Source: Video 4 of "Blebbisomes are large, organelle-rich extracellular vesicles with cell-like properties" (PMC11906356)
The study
The authors study very large, membrane-enclosed vesicles released by cultured human and mouse cells, normal and cancerous. They use live light microscopy, electron microscopy and biochemistry to ask how these vesicles arise, what they contain and how they behave.

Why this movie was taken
It is part of the basic description of how such vesicles come from living, motile cells. Cells on a coated glass surface are filmed by differential interference contrast (DIC), a transmitted-light method; there is no fluorescent marker, and grey levels show relief-like optical contrast. No drug or knockdown is mentioned. The caption does not name the cell line. Single panel, 186 × 170 µm. The film covers 7.8 h in 88 frames, so about 5.4 min per frame if evenly spaced; no clock is printed. The coloured symbols were added by the authors: a green arrow marks the nucleus of the followed cell, and a magenta arrowhead marks the vesicle-related site of interest.

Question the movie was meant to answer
Does the followed cell give rise to a large vesicle, and if so, from which part of the cell and by what sequence of shape changes? What does the cell do over the rest of the film?

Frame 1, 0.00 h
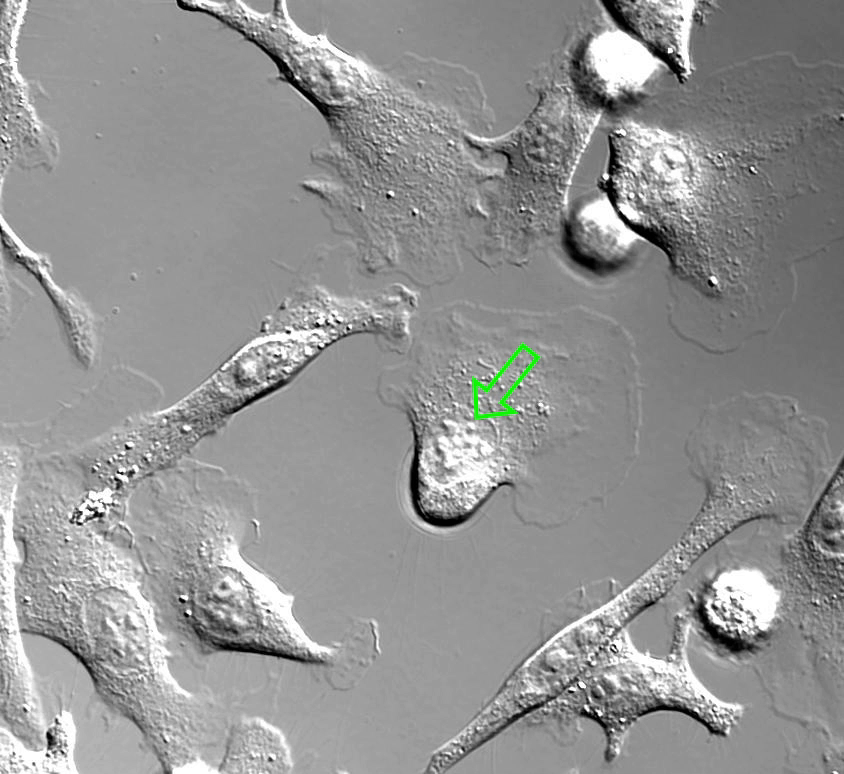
These cultured cells crawl as individuals over coated glass, and the experiment asks whether one of them sheds part of itself as a large vesicle. In motile cells generally, actin polymerisation pushes a thin lamella forward, adhesions to the substrate provide grip, and myosin contraction pulls in the rear. A rear that stays anchored while the body advances can be drawn into a tail, which then either retracts or breaks, so the trailing side is one plausible source of a vesicle; blebbing or budding elsewhere are others.

The followed cell is already strongly polarised. It has spread a broad, very flat, organelle-poor lamella to one side, with granules and probably mitochondria crowded behind it, while the nucleus sits in a thick mound near the opposite edge. That edge is smooth, steep and rounded, as expected of a contracted rear, and faint fibres on the glass beyond it may be retraction fibres marking where the cell has been. It has no long tail and no separate vesicle yet.

Its neighbours show other states of the same motility: fan-shaped lamellae, stretched spindle bodies and narrow tails. A few cells are rounded up, either in mitosis or poorly attached; DIC alone cannot tell which.

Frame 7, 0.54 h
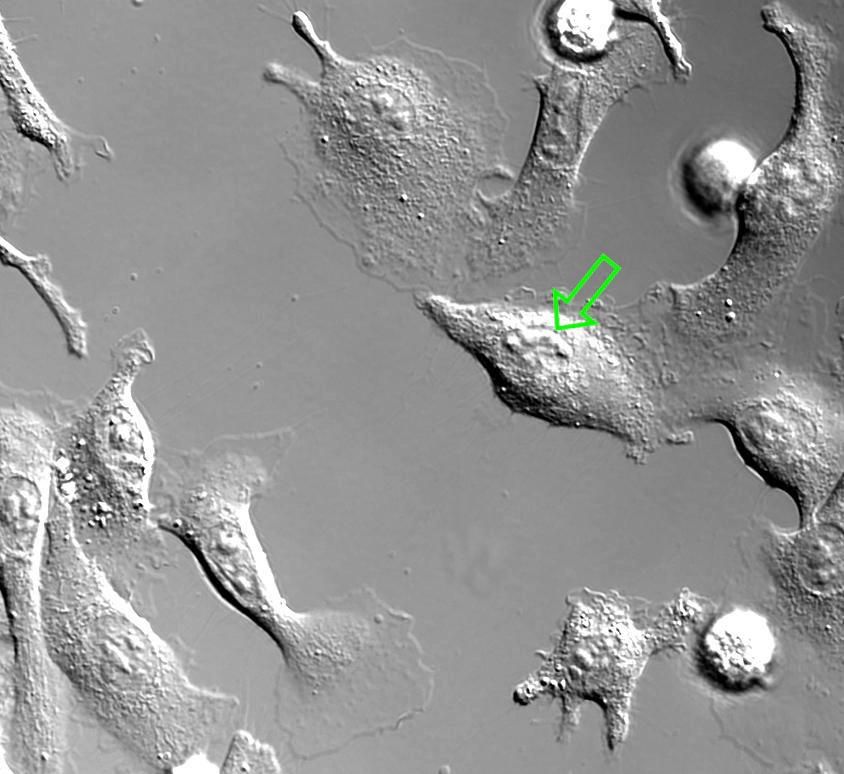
The followed cell keeps crawling the way its lamella pointed, and its rear is hauled in whole: the nucleus advances roughly 25 µm in half an hour (about 50 µm/h). The rounded trailing edge flattens, breaks into short points as if releasing from several adhesions in turn, then smooths again, consistent with myosin-driven retraction. No tail is severed and no vesicle appears.

The front changes when it meets the neighbours' lamellae, at about 0.18 h. Its margin ruffles, and the broad lamella then shrinks while the body elongates across its former path. Contact inhibition of locomotion would explain this, though overlapping sheets hide the true edge in DIC. One drawn-out corner, near the upper neighbour, could be an adhesion that has not let go; whether it becomes a tail is open.

Two spindle neighbours shorten into balls within 10–15 min and then respread, so rounding here can also be transient recoil, a possibility my first note omitted.

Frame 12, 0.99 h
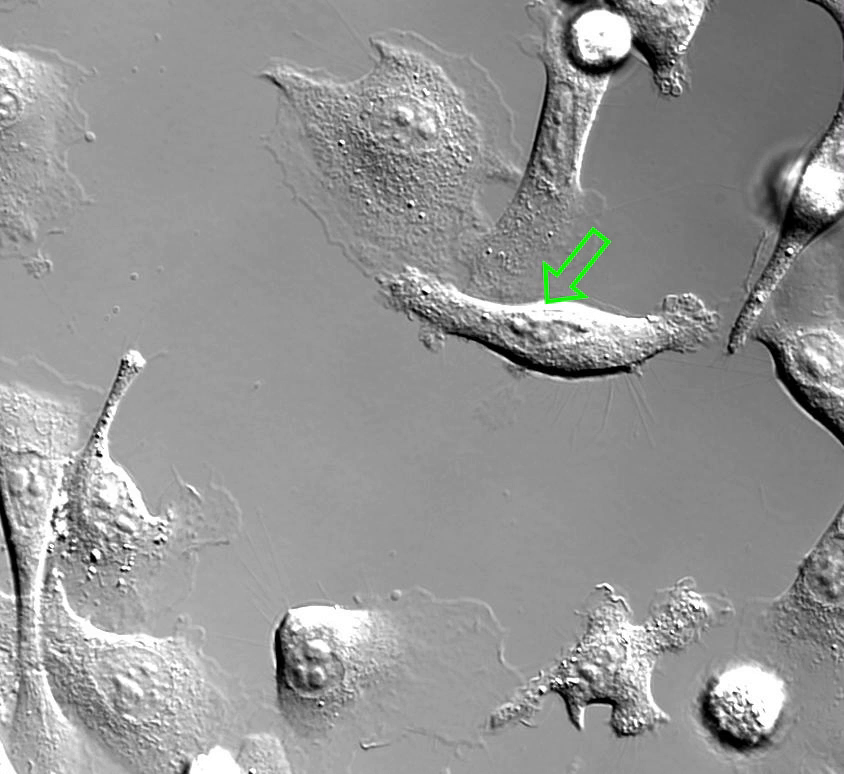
The followed cell breaks its contacts and stops advancing: its nucleus shifts only several µm in 27 min, against about 25 µm before. Its body narrows into a bipolar spindle, probably because front and rear now compete across an axis turned to lie along the neighbours' margin.

The right-hand contacts come apart under tension. The lower neighbour is drawn into a point at 0.81 h, only a thin strand spans the gap at 0.90 h, and by 0.99 h that is gone and the upper neighbour has retracted to a narrow tail. Such mutual withdrawal strengthens the contact-inhibition reading. The cell's lower corner pulls in too, leaving retraction fibres on the glass, and a ruffling protrusion then forms at that end.

The drawn-out corner I flagged has become a blunt, ruffling, slightly advancing end, so it is not currently a passive tail. No vesicle is visible.

Below, a spindle neighbour's tail recoils about 25 µm in some 5 min, apparently intact: a long tail need not shed anything.

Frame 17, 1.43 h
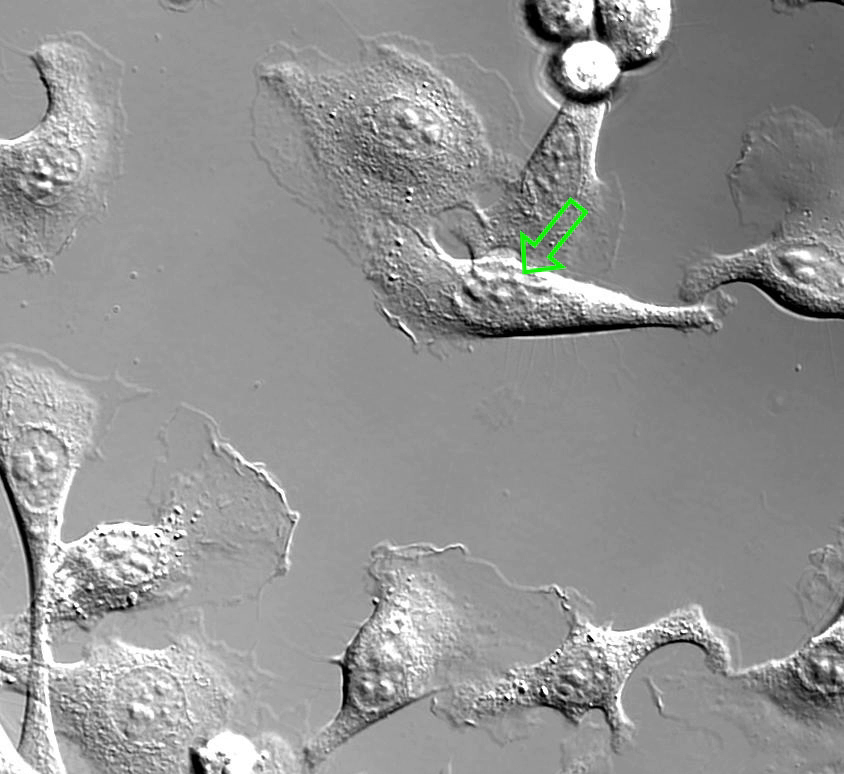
The followed cell repolarises, and its tail is now forming by anchorage. The end beside the large upper-left neighbour, the corner I first flagged, widens into a flat, ruffling front, while the nucleus moves roughly 10 µm toward it. The opposite tip ruffles, meets the right-hand neighbour's new lamella by 1.08 h, then stays almost in place. The body therefore draws out behind the nucleus into a smooth taper some 25 µm long, with a small knob at its tip. A tip held by adhesions, while traction and myosin tension pull the body away, would explain this. Pull from the neighbour is less likely, since it turns its broad lamella elsewhere and keeps only a narrow arm near the tip.

The tail is still continuous with the body, so no vesicle exists yet; it could snap, thin or recoil.

The lower-left granular cell shows the recoil outcome: it absorbs its tail by about 1.17 h, then enlarges its lamella on the other side, perhaps reusing membrane and cytoskeleton.

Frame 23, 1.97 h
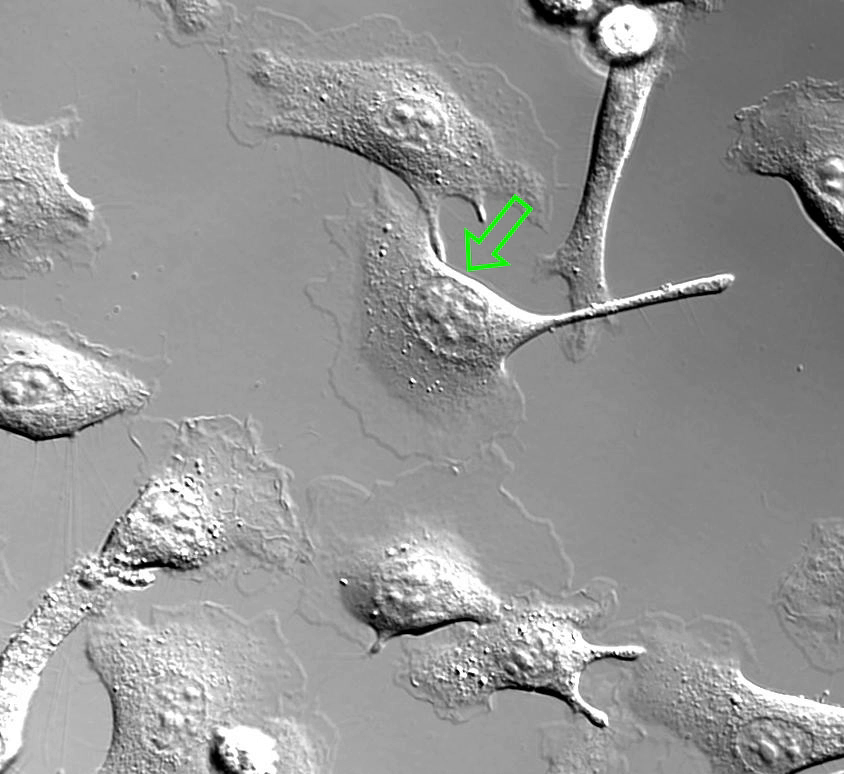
The followed cell commits to one front and turns its opposite end into a true tail. Until about 1.79 h the two ends compete: a lamella spreads into the cell-free area below, while the tail tip opens a ruffling fan nearly 20 µm wide. The fan then shrinks, and by 1.97 h the tail is a thin, nearly even rod about 45 µm long, with fine fibres on the glass near its tip. Loss of protrusion at the tip while tension and some adhesion persist would explain this, with material probably flowing back into the body.

My anchored-tip account needs correcting: the tip was a losing second front, not just a passive anchor. The right-hand neighbour let go by 1.61 h, before most of the thinning, so its pull is not needed.

The spindle neighbour's foot now extends across the tail's line, apparently beneath it, so the shaft may be lifted off the glass.

The tail remains continuous, with only tiny beads and no vesicle. Recoil is still possible: a cell below has just pulled its own tail in to a stub.

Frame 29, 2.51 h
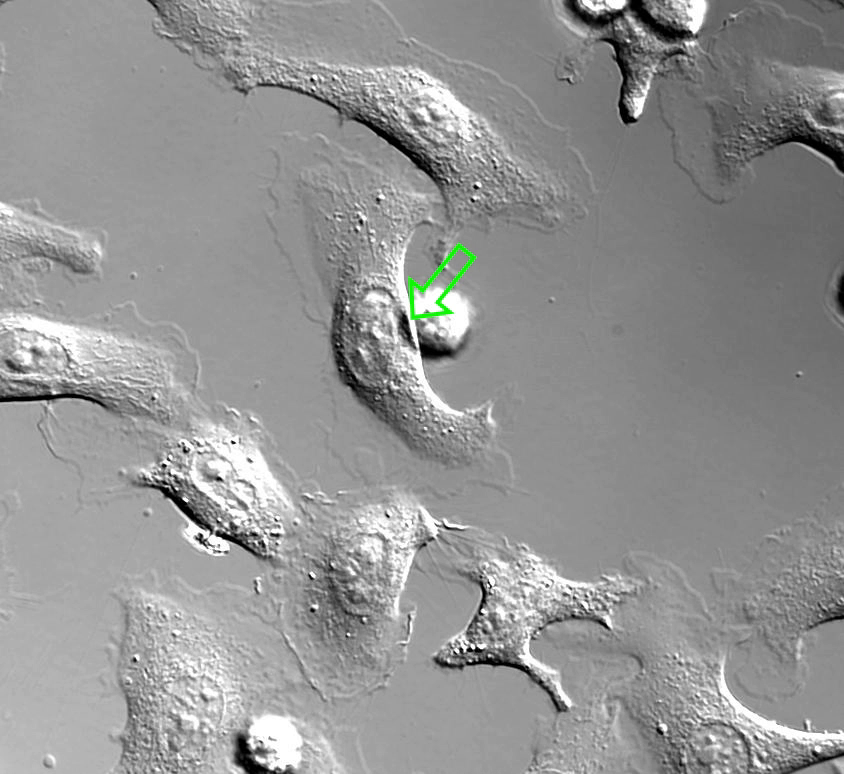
The followed cell resolves its tail by recoil. Nearly all of the 45 µm rod is pulled in within one frame interval, about 5 min, leaving a knobbed stub at 2.06 h that merges into the body by 2.15 h. Loss of the last tip adhesions, followed by elastic and myosin-driven shortening, would explain the speed; a lifted shaft would help. This tail seems to yield no vesicle.

The recoil leaves a smooth, concave rear under tension between two still-attached ends. Behind a thin lamella the nucleus shifts roughly 15 µm away from the old tail, and the body bends into a crescent. Its lower end is becoming a hooked corner, a possible new tail.

The 12–13 µm granular sphere beside the rear is abruptly present at 2.24 h, without visible budding. It is probably a floating cell or debris that settled; another appears and leaves elsewhere. A release between frames is not strictly excluded.

The right-hand spindle neighbour accelerates into a roughly 50 µm retraction, ending as a stub, again without visible shedding.

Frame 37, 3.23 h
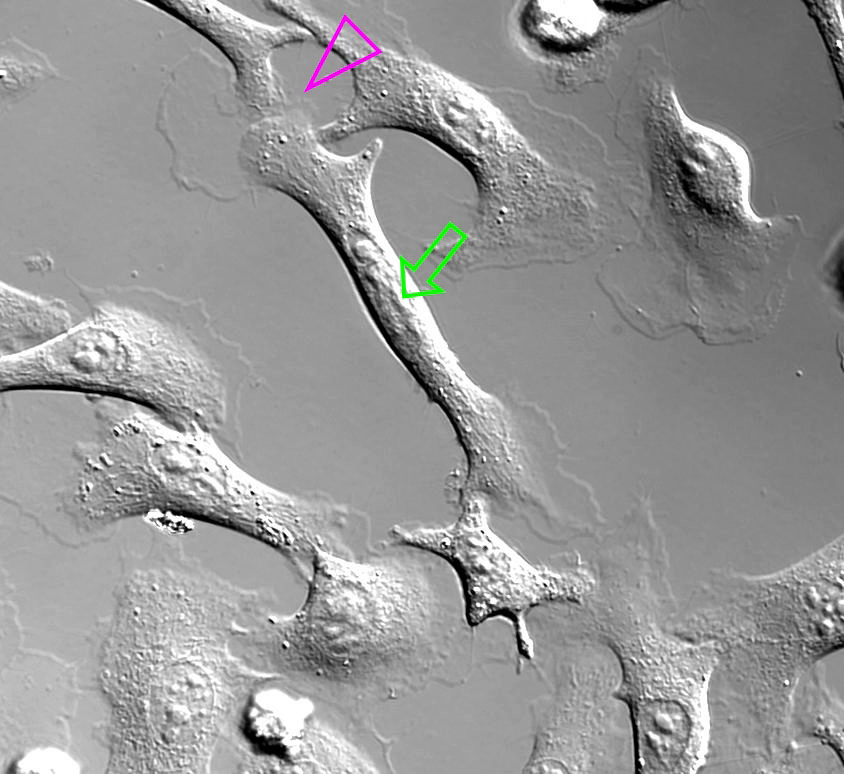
The followed cell reverses its polarity. The lower end, the hooked corner I thought might become a tail, instead fans out by 2.60 h and advances as the front, reaching the star-shaped granular neighbour by about 3.2 h. The upper lamella shrinks and thickens, so that end is now the likely rear.

Because both ends still grip, the cell stretches from about 70 to 100 µm. The body narrows to roughly 10 µm and squeezes the nucleus into a long, thin shape, which suggests tension along the axis, probably actomyosin working against adhesions at each end.

The rear is notched by 2.96 h, then forks into a blunt lobe and a short horn around the upper neighbour's arm, as if a few adhesions hold while the membrane between them withdraws. A second neighbour's lamella closes in there too. The authors' arrowhead marks this site from 2.69 h, but no separate vesicle is visible.

A similar sphere appears among the lower cells just as the one beside the cell vanishes, then drifts away, supporting a floating cell or debris.

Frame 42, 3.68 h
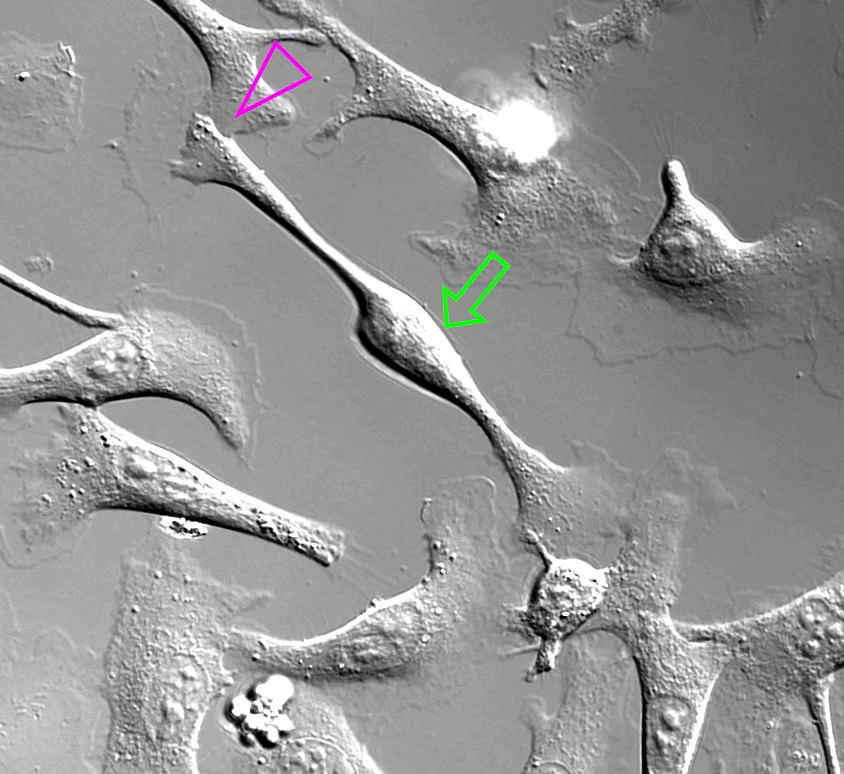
The followed cell now draws its upper end into a second true tail, this time with a swollen foot. The short horn is absorbed by 3.32 h, and the end pulls free of the upper neighbours by about 3.5 h, so the fork was transient. The foot still grips, with a spiky edge, while the nucleus moves roughly 12 µm toward the lower front. The shaft between them thins steadily and fastest after 3.59 h, to about 5 µm, as the body gathers into a thicker mound, probably because traction and contraction empty cytoplasm from the shaft.

The foot, about 12 µm wide, is the best vesicle candidate so far, but remains continuous with the cell. Recoil is still possible: the right-hand neighbour pulls in some 20 µm of tail between 3.59 and 3.68 h, leaving retraction fibres but no visible vesicle.

At the front, the star-shaped neighbour rounds up by 3.50 h. A sphere among the lower cells becomes a grape-like cluster, possibly apoptotic blebbing, a different route to fragments.

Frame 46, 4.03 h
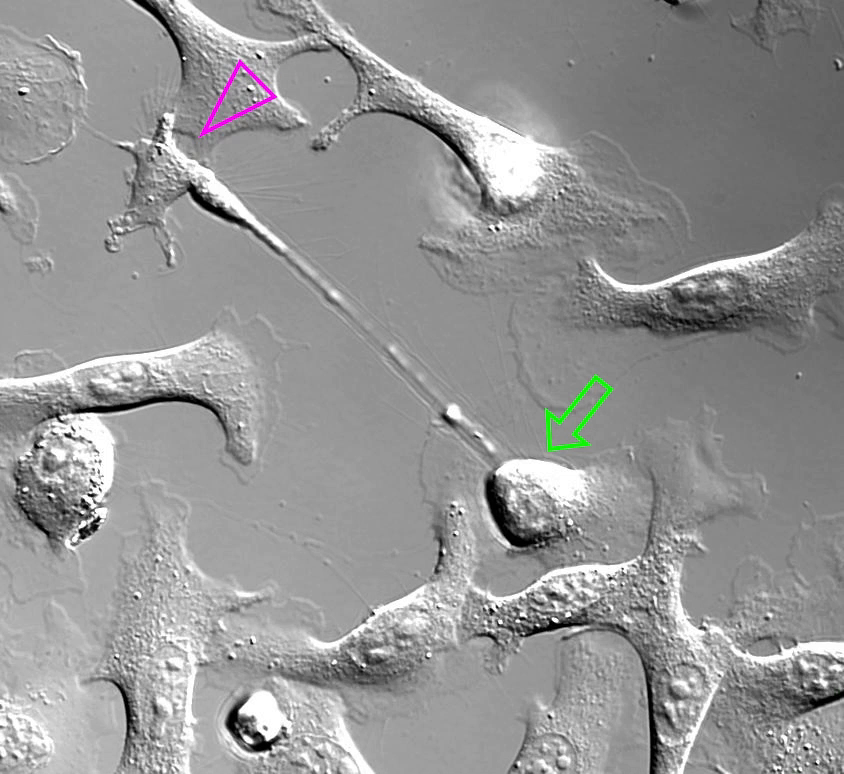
The followed cell now pulls its body away while its second tail stays gripped, the opposite of the earlier recoil. The nucleus moves about 45 µm toward the lower front in 21 min, and the body gathers into a thick mound at its lamella. Strong front traction with rear contraction would explain this; a lobe beside the tail base, seen at 3.77–3.86 h and then gone, is probably a pressure-driven bleb.

The shaft thins abruptly between 3.77 and 3.86 h, then stretches to about 90 µm, only 2–3 µm wide. Its beads, one near the body, suggest pearling as cytoplasm drains and membrane tension rises. Its straightness implies it still bears load, but DIC cannot prove it remains open.

The foot spreads, then forms knobbed arms and retraction fibres, while cytoplasm pools in a spindle-shaped swelling at its neck. This is now a strong, nucleus-free vesicle precursor, though not visibly severed.

Rounding is again reversible: the star-shaped neighbour respreads, while the lower-left granular cell absorbs its tail and rounds up.

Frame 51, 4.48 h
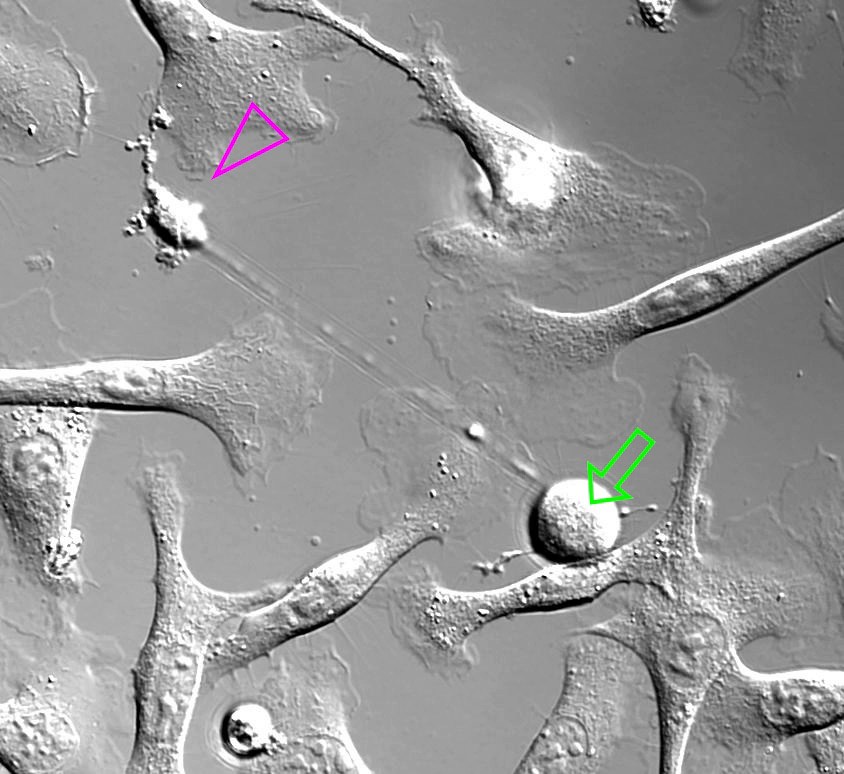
The followed cell rounds up while still tethered to its foot. It withdraws its lamella until about 4.39 h, leaving thin, beaded retraction fibres on two sides, and by 4.48 h it is a smooth sphere about 18 µm across with no nuclear outline visible. Mitotic entry would explain this, through adhesion loss, cortical tension and swelling. So the mound I credited to traction and rear contraction may partly have been early rounding. Unlabelled DIC cannot exclude transient detachment, and the lower-left granular cell has just rounded and respread.

The foot condenses too. Its arms collapse into bead chains while the neck swelling gathers into a compact, bumpy body about 12 µm long. With the nucleus far away, this suggests the fragment has its own contractile cortex, though surface tension could contribute.

The shaft, still about 90 µm long, fades, probably from further draining plus lifting out of focus. A neighbour's lamella spreads across its line without deflecting it, supporting suspension. No break is visible, so release remains unproven.

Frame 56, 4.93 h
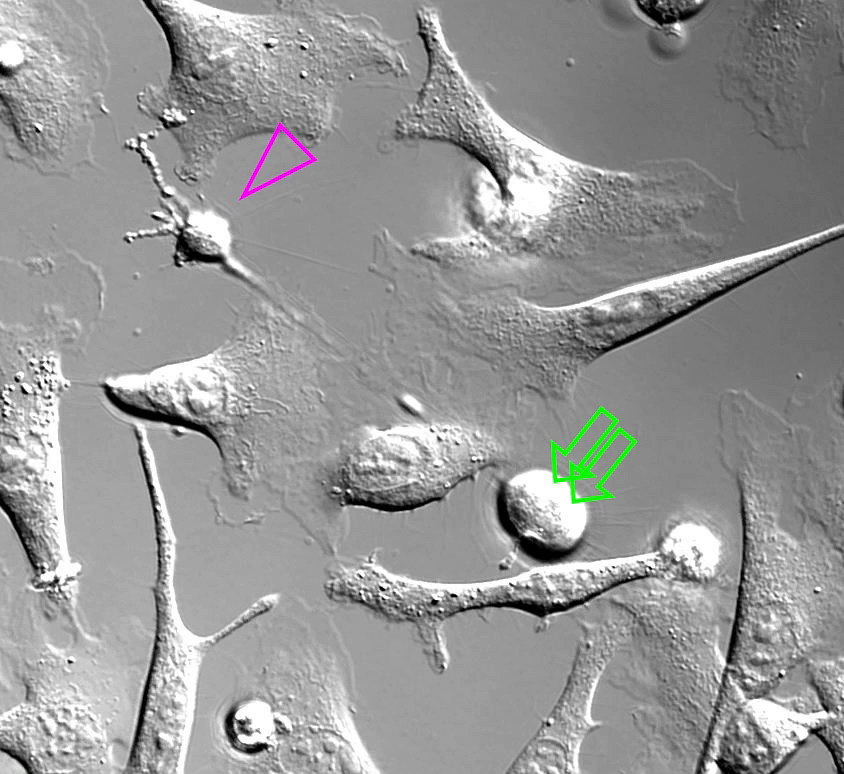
The followed cell is probably in mitosis and may be starting to divide. It stays a smooth sphere for 27 min, far longer than the 10–15 min recoil-rounding of its neighbours, while thin retraction fibres still hold it to the glass. By 4.93 h it is slightly elongated with a crease at its lower side, and the authors now mark two nuclei. Chromosomes are unresolved and no complete furrow is visible.

The foot keeps rounding, its arms thinning to bead chains, and grows a tapered stalk on the shaft side after about 4.66 h, perhaps as it takes up shaft material. Fragment and cell each shift some 7 µm toward the other, closing the gap between their centres from about 108 to 95 µm, as tether tension could cause. The largest bead moves about 15 µm toward the fragment, but gradually. Between bead and cell the respreading neighbour hides most of the line, yet short fibres lying on the shaft's axis still project from the cell at 4.93 h. Slow bead drift and a closing gap fit a draining tube still under load better than one already snapped. A break hidden by the neighbour cannot be excluded.

